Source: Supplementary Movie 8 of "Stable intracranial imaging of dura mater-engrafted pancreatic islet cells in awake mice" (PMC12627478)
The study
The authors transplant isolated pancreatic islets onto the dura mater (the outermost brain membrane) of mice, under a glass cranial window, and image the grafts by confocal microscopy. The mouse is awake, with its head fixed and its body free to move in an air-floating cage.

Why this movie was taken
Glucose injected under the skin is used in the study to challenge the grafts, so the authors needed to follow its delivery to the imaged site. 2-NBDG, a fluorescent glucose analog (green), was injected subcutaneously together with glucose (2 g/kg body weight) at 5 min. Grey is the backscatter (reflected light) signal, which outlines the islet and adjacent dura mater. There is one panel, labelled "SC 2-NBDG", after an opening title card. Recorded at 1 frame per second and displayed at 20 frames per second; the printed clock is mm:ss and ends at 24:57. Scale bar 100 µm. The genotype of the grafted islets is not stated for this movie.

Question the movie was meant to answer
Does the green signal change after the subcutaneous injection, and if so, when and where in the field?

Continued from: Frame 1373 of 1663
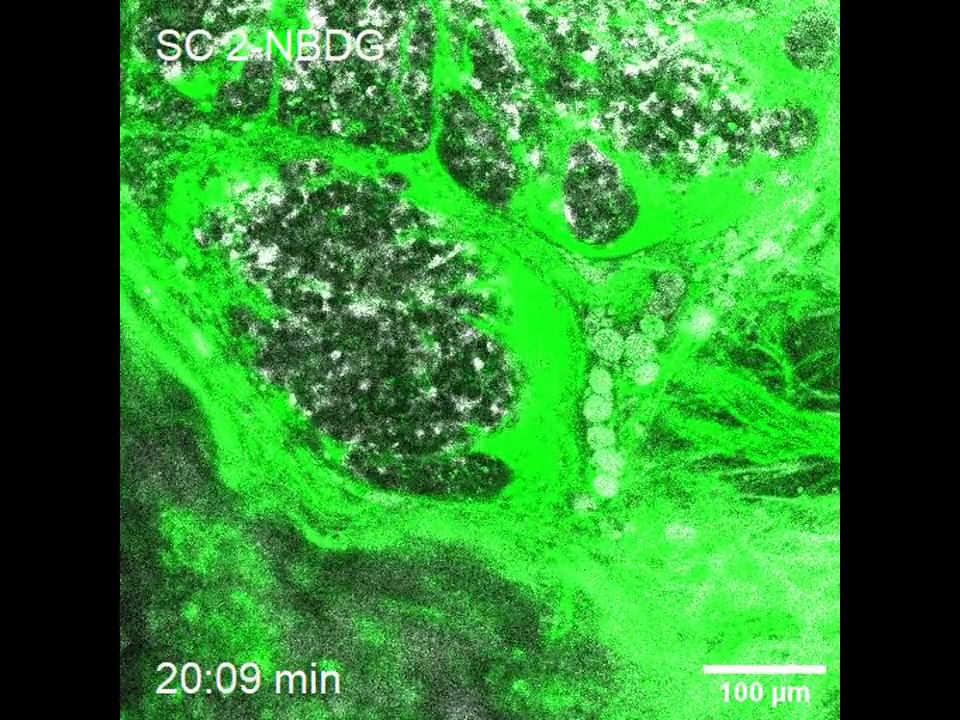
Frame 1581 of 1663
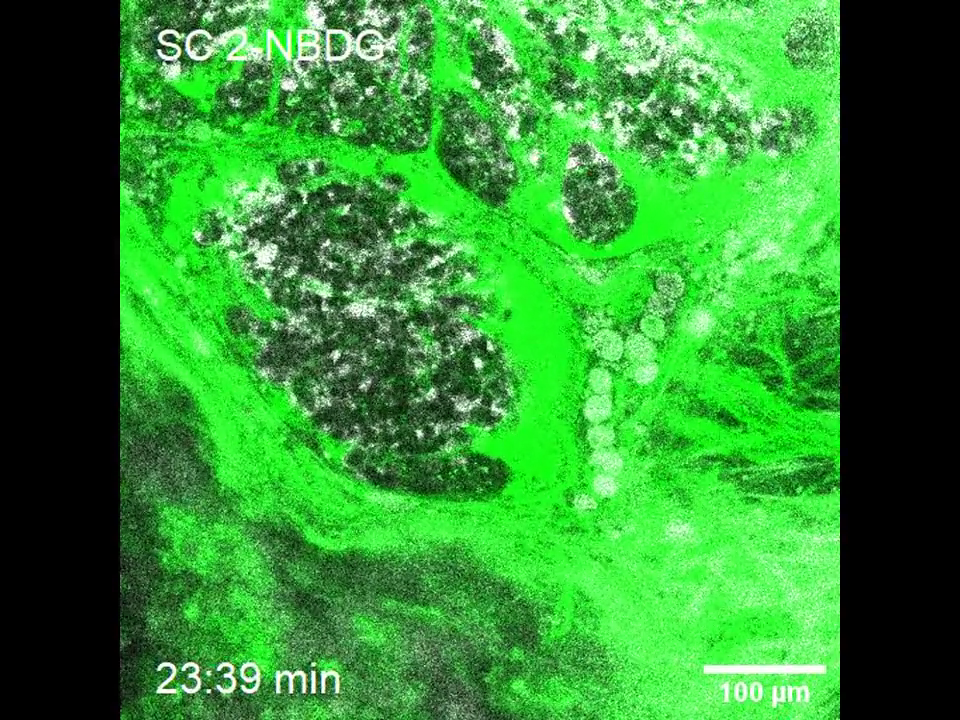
2-NBDG continues to rise slowly around the graft almost nineteen minutes after injection, with no washout. From 20:09 to 23:39 the unsaturated tissue gains about another tenth, and the dim tissue beyond the graft gains roughly 12 to 23 percent. Continued absorption from the subcutaneous depot, with slow spread into less accessible tissue, probably explains this. The saturated bands and strongly scattering dura look level but cannot reveal a rise or fall.

The endocrine interior also brightens slightly. Beyond about 20 µm from the lobe's edge the signal is nearly the same at every depth toward the centre, without the steep inward decline expected if tracer were advancing only from the rim. Slow entry throughout the lobe could produce this, but so could light from labelled tissue above and below. The lobes keep their sharp borders and remain far darker than the bands, so strong cellular accumulation is still not evident.

The fibre bundles next to the adipocyte-like bodies keep the same strands and gaps. Only their fine texture flickers, which small movements of the dura explain; there is no sign of matrix remodelling.

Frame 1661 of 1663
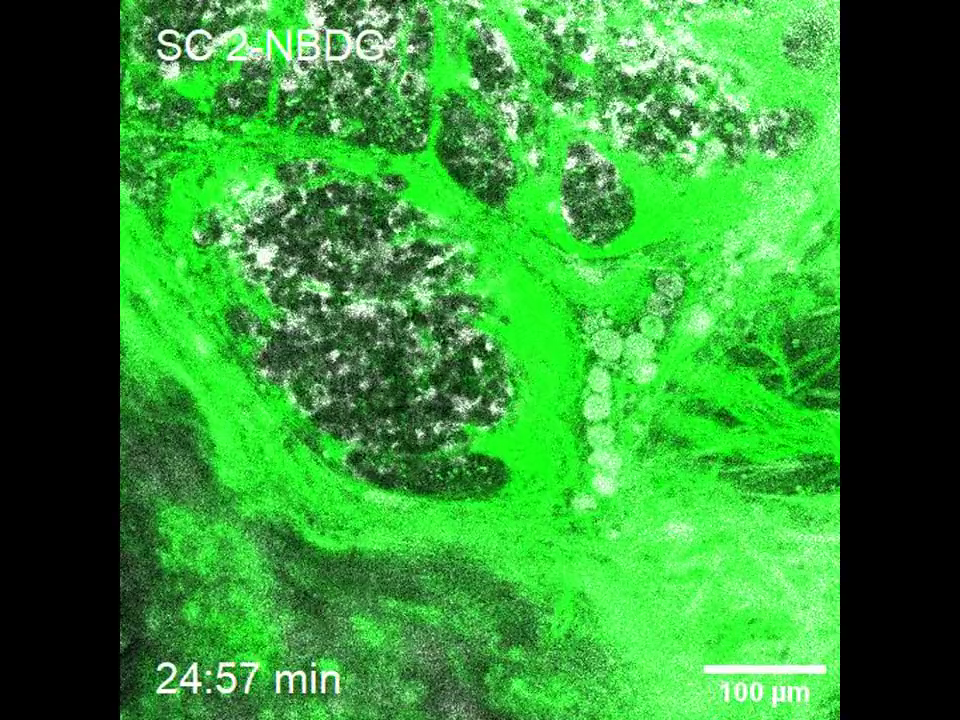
The graft ends the recording, almost twenty minutes after injection, still bathed in 2-NBDG whose level has not clearly stopped rising. From 23:39 to 24:57 the unsaturated tissue gains a couple of percent and the dim tissue beyond the graft about 4 to 7 percent. The rise has slowed greatly since the first minutes, but neither a true plateau nor washout has been shown. The bands beside the oval lobe look level because they are at the display limit.

The fibre bundles beyond the adipocyte-like bodies keep their arrangement to the end, and the slight changes in texture fit small movements of the dura through the focal plane.

The endocrine lobes stay far darker than their surroundings and keep sharp borders, although their interiors have brightened slowly and nearly uniformly since arrival; the fine specks in the lower lobule do not clearly multiply. The movie therefore shows delivery detectable within about half a minute, then slow filling of the graft's surroundings, probably through leaky dural vessels. It does not establish uptake by beta cells, glucose concentration or insulin release.

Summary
A grafted islet depends on host blood for glucose. Here 2-NBDG had to leave its subcutaneous depot, circulate and exit dural vessels to reach the endocrine cells. Before injection at 5:00, adipocyte-like bodies and small spots already gave signal, while the spaces around the islet lobes were dark. The tissue jerked by a few micrometres between 04:39 and 05:15, probably from handling, and still looked like baseline at 05:21. Signal appeared in fibrous dura and around the lobes between about 05:25 and 05:40 and was obvious by 07:06. A curved, probably vascular structure in the dura led its immediate surroundings from about 05:45, then lost contrast as they filled, consistent with leakage through permeable vessels; dural vessels are known to be fenestrated and to lack tight junctions (PMC12998060). Tracer then kept accumulating to the end at a falling rate. Bands and strongly scattering dura levelled off only where the display was saturated; unsaturated tissue, especially the dim tissue beyond the graft, was still rising slowly at 24:57, without washout. Endocrine lobes stayed far darker than the bands, with sharp borders, but their interiors brightened slowly. The tracer therefore reached their surroundings, but strong cellular accumulation was not evident.

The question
Yes, the signal changes after injection. The movie answers this clearly for arrival time and broad location: tissue is at baseline at 03:39 (frame 381), the first detectable rise comes about half a minute after the stated injection time, and filling is plain at 07:06 (frame 589). Signal rises mainly around and between lobes and in fibrous dura, with only a small rise in lobe interiors (frames 1165 and 1661). It answers only partly where the tracer lies, because no vessel marker separates plasma from interstitium, and saturation hides the bands' later time course. No balance between supply and removal can be claimed. A vehicle control is absent, but the timing and extent make tracer delivery the likeliest cause; the movement around injection is over by 05:24 and cannot explain a sustained rise. Uptake, glucose concentration and insulin release remain untested.

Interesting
First, broad, smooth compartments beside the lobes fill more uniformly than the fibre bundles. They could be fluid-rich interstitium or wide blood spaces, which would give the graft different exchange routes. I am confident they fill but unsure what they are; intravenous large dextran and endothelial labelling would distinguish these.

Second, the oval lobe's interior rises only weakly over nearly twenty minutes, almost equally at all depths beyond about 20 µm from its edge, and no obvious capillary network fills inside it. Another graft in the same study shows perfused intra-islet capillaries (Supplementary Movie 1), and in islets grafted in the eye 2-NBDG entered islet cells rapidly (PMC7695455). Here the cause could be weak uptake, limited penetration or optical loss, and the small rise could be slow entry or light from labelled tissue above and below. I am confident of the contrast but not its cause. Depth stacks with vessel labelling, an inert tracer of similar size, and calcium imaging during glucose challenge would help.

Third, round bodies about 23 µm across carry signal before injection and lack a matching rise. They may be autofluorescent adipocytes excluding the sugar, perhaps host dural fat or cells carried over with the islets. Identity is moderately likely, origin unknown; lipid dye, perilipin staining and donor-host genetic labels would test both.

